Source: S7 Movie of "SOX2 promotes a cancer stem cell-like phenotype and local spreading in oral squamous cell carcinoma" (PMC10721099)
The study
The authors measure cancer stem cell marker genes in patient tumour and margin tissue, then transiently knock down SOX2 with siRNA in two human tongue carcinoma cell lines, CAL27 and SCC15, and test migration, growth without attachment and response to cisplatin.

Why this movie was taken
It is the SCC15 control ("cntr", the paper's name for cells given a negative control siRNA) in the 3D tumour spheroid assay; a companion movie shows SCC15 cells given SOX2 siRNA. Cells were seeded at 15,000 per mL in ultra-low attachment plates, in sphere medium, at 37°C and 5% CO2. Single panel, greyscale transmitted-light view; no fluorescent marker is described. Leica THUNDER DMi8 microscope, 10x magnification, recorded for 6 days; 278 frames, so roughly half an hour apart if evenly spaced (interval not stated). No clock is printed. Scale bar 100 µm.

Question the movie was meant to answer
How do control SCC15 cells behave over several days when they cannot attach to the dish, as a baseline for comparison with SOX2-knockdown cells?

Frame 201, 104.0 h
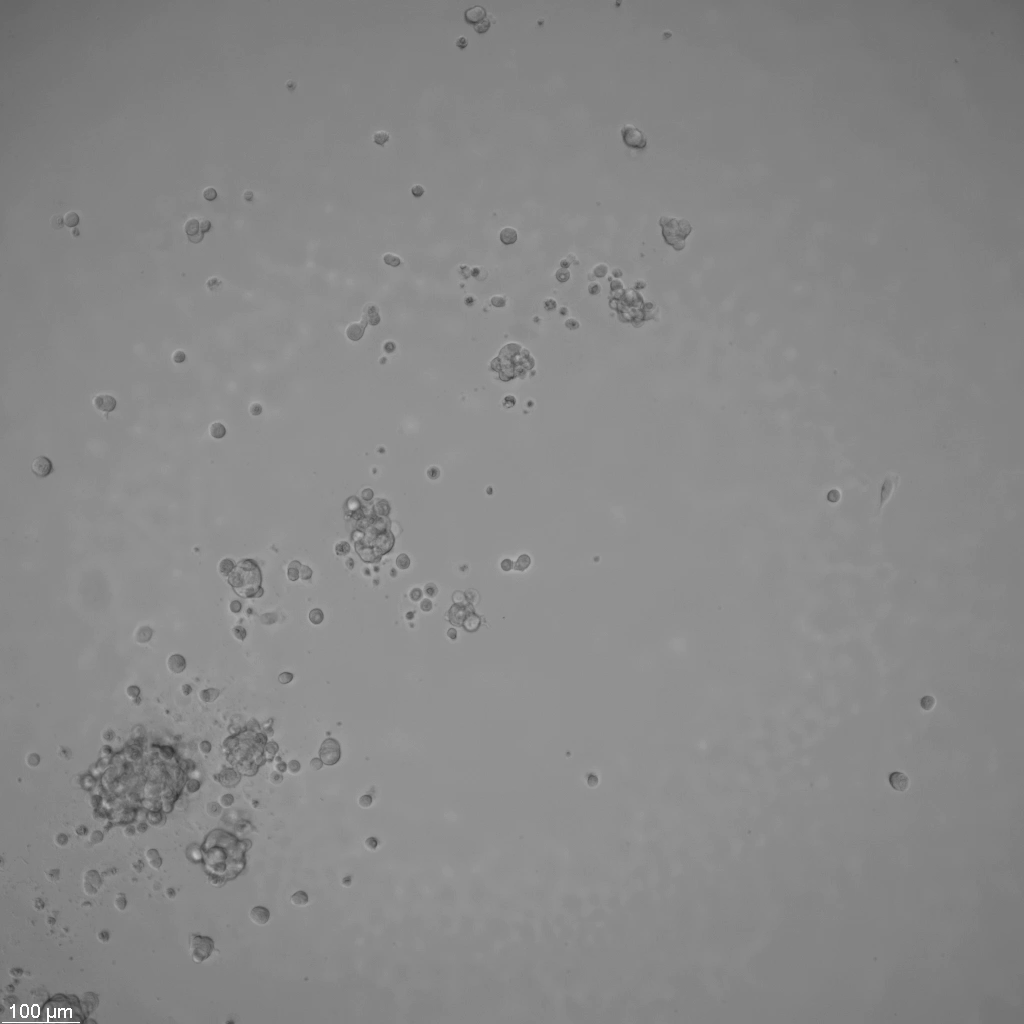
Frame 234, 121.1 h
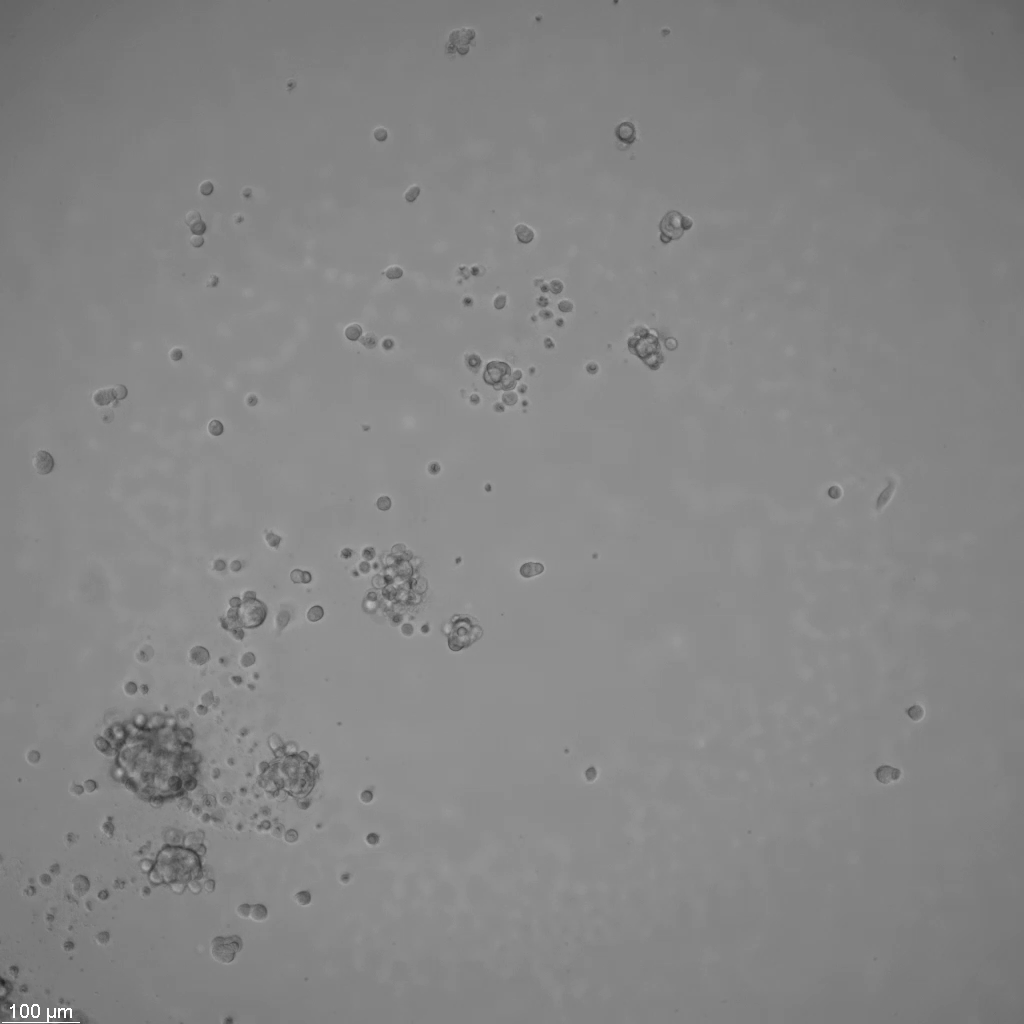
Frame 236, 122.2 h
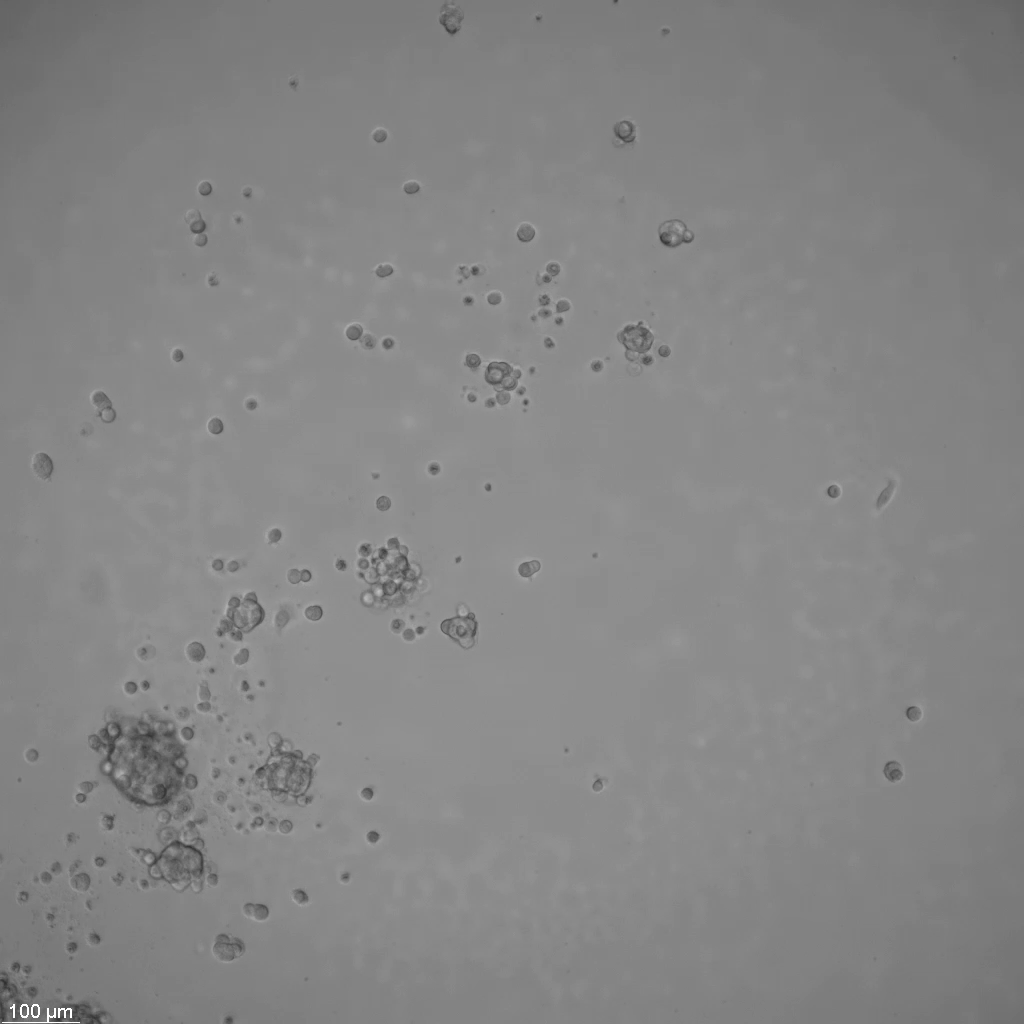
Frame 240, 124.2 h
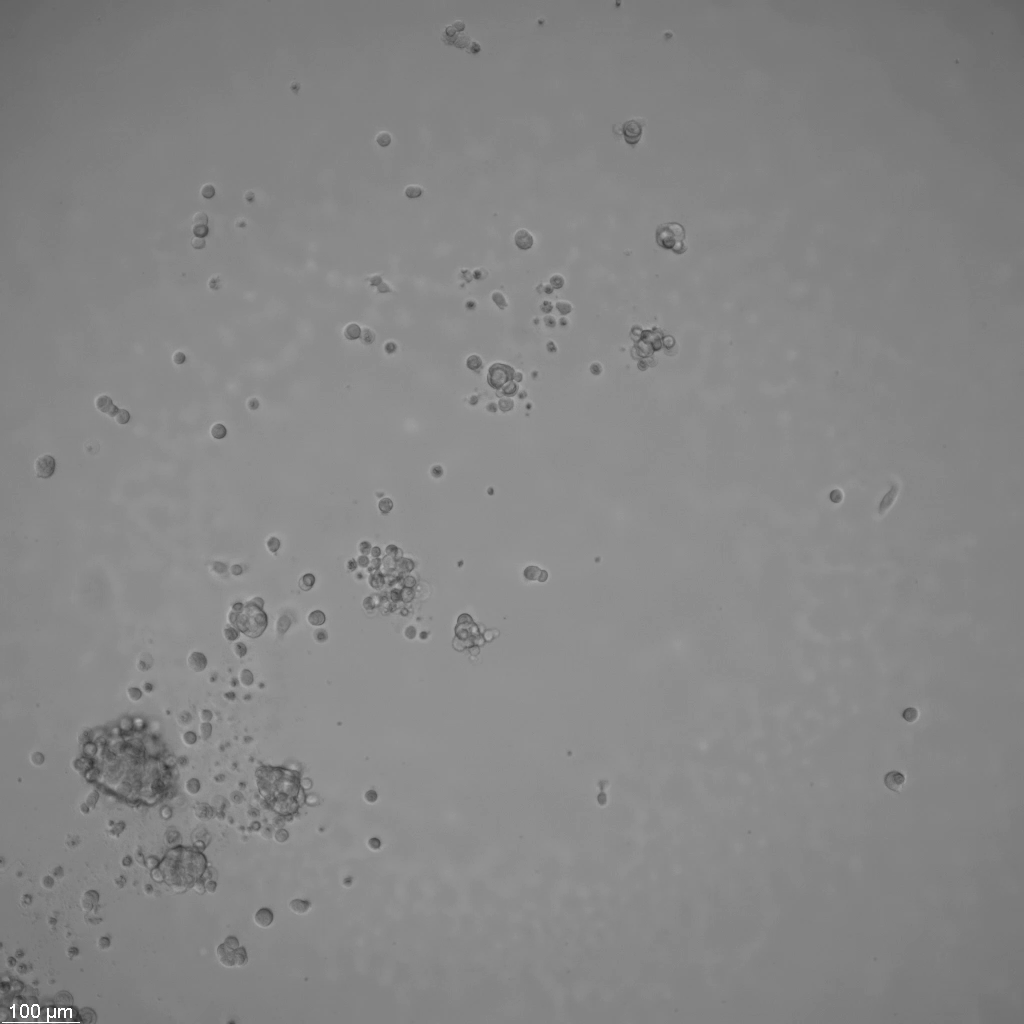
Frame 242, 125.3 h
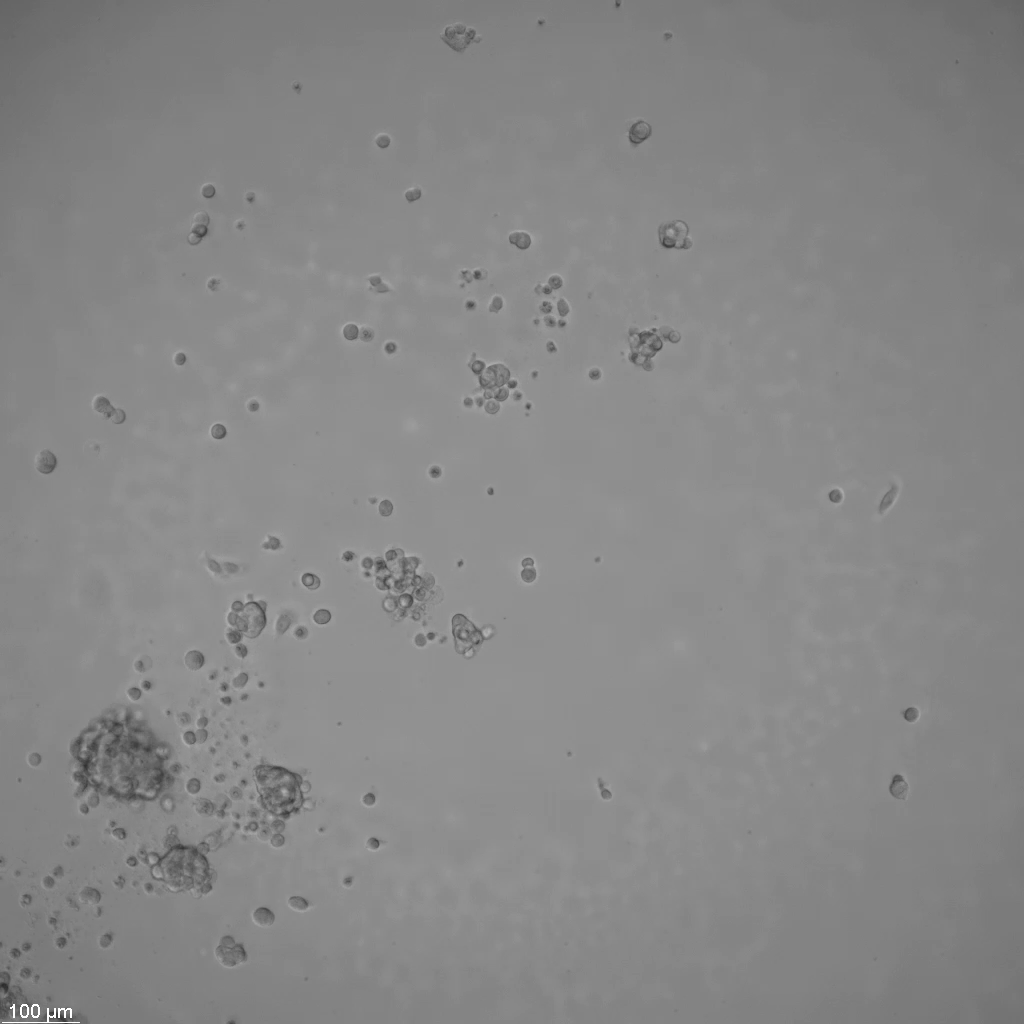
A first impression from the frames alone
Sisters of one division take different shapes: one a long-lived spindle, one round. One daughter of the 48-51 h division became a tapered cell within one frame interval at about 92 h, moved off, and stayed spindle-shaped for about two days before shortening near 143 h. Its sister, in the same medium and close by, stayed round throughout. The shapes are clear. Anchorage to self-deposited matrix or a shift toward a mesenchymal state is inference. The difference arose about 40 h after division, so it need not be inherited at mitosis.

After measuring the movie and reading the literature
One sister cell spreads, the other stays compact
On a plate meant to stop cells sticking, two cells from one division lay side by side for about 40 hours, then one suddenly flattened, crawled a short way and stayed stretched for two days while its sister stayed compact; this was seen in one pair only.

This is one sister pair, so cause and frequency are untested; no stain, reporter or blocking test exists for it.

What is seen is clear. A single round SCC15 cell on the sparse right side divides at about 48-51 h. Its two daughters are found as exactly two objects in 180 of 180 later frames. For about 40 h they lie some 35 um apart without a lasting difference. Between frames 178 and 179 (92.0-92.5 h) the right daughter goes from aspect ratio 1.1 to 2.0, then 3.5 a frame later; its area rises by half and its halo fades from 14 to 8. The sister, in the same frames, does not change, which rules out focus or stage motion.

The right daughter then behaves like a crawling cell: broad front, thin tail, fibres left behind, brief rounding and a new axis. It moves 30-40 um from its sister, mostly in ten hours, and is elongated in 98 of 100 frames; the sister is elongated in 0 of 180.

The first account needs correcting. The switch is at frame 179. Shortening starts at about 131-138 h. The sister was not always round: for six hours after division it had a tail and weak halo. Both daughters therefore changed shape at some time; only one did so lastingly.

In this well 2-3 other pale flattened or tapered cells appear at the lower left. On the sparse side, 1 of 5 objects is a lasting spindle. One of the other four makes protrusions at most sampled frames yet keeps a compact body, which speaks against protrusion being sufficient. I saw 0 of 3 comparable wells with an equally clear spindle, at sampled frames and in differing image quality, so nothing follows about SOX2.

The best reading is late attachment on a surface not fully repellent. A visible surface defect is not supported: texture at the spindle's site was ordinary before it arrived (0.41-0.63; middle half of the field 0.33-0.84), but a chemical defect would not show. Step-size measurement gave no evidence of anchorage, so attachment rests on shape and crawling. Self-made matrix, a mesenchymal shift or another internal change remain untested.

Onset of spreading is already known to vary between cells under one condition. The paper's only figure of this assay, Fig 5A, shows spheres, counts and diameters; the text read does not mention attached cells or sisters. What is left as new is the setting, in one pair. Its main use is a caution that a low-attachment well can hold crawling cells.

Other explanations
Rivals 1 and 2 are possible causes of the attachment, so they overlap with the best explanation. 1) Local coating irregularity under the spot, about 25%. For: the pair lies at the outer edge of a ring of blurred background texture. Against: before the cell arrived (frames 5-90), background texture at the spindle's site was 0.63 and 0.41, ordinary for the field (25th-75th percentile 0.33-0.84, n=533 grid sites); the sister's site gave 1.72, higher, not lower, though nearby mother-cell halo may inflate it; no scratch or particle seen; the cell moved and re-oriented. A chemical defect would be invisible. 2) Self-deposited matrix, about 20%: fits the days-long delay; no stain. 3) Shift to a mesenchymal state, about 10%: shape and crawling fit; no marker; shape partly reversed by the end. 4) Unequal fate set at mitosis, about 3%: daughter areas similar (median 116 and 118 px at 99-118), about 40 h without lasting difference, and the sister that first grew a tail was the other one. Against this dismissal: size and outline say nothing about molecular state. 5) Tracking, focus, drift or splice artefact, under 2%: two objects in 180 of 180 frames and the sister unchanged in the same frames.

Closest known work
Nearest opened: PMC6369430 (keyword passages): round planktonic fibroblasts and endothelial cells begin spreading at varying times on one substrate. Same: abrupt round-to-spread onset, cell-to-cell variation. Differs: adhesive substrates, minutes to hours, no carcinoma, no sisters. PMC10690954 (keyword passages): time-lapse of pancreatic cancer spheres adhering and spreading. Differs: normal plates, spheres. PMC11327450 (keyword passages): low-attachment plate brands, including Corning Costar, differ in loose cells; no spindle attachment in passages read. PMC6310885 (abstract in search only): fast spreading in 5-20 min in fibroblasts and cancer cells. Left as new: only the setting, one sister pair diverging after about 40 h on a low-attachment plate; none found in 7 searches.

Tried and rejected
A check gave no output. A check failed after printing the scale bar. Stage registration was unreliable (shifts to -33 px), so movement is relative to the sister, whose own motion is included. Relative step size did not separate the spread from the round state (R-L step rms 1.03 px before, 1.44 and 1.64 after): it gives no evidence of anchorage and rises rather than falls. The first texture score (3.57 at the site) was contaminated by cells; repeated with cells masked. Automatic counts of elongated objects were higher in the other wells than here at most frames, but mixed doublets, debris, strands and edge objects and missed pale cells, so they are not a rate and do not establish absence elsewhere. A census of sister pairs was not done.

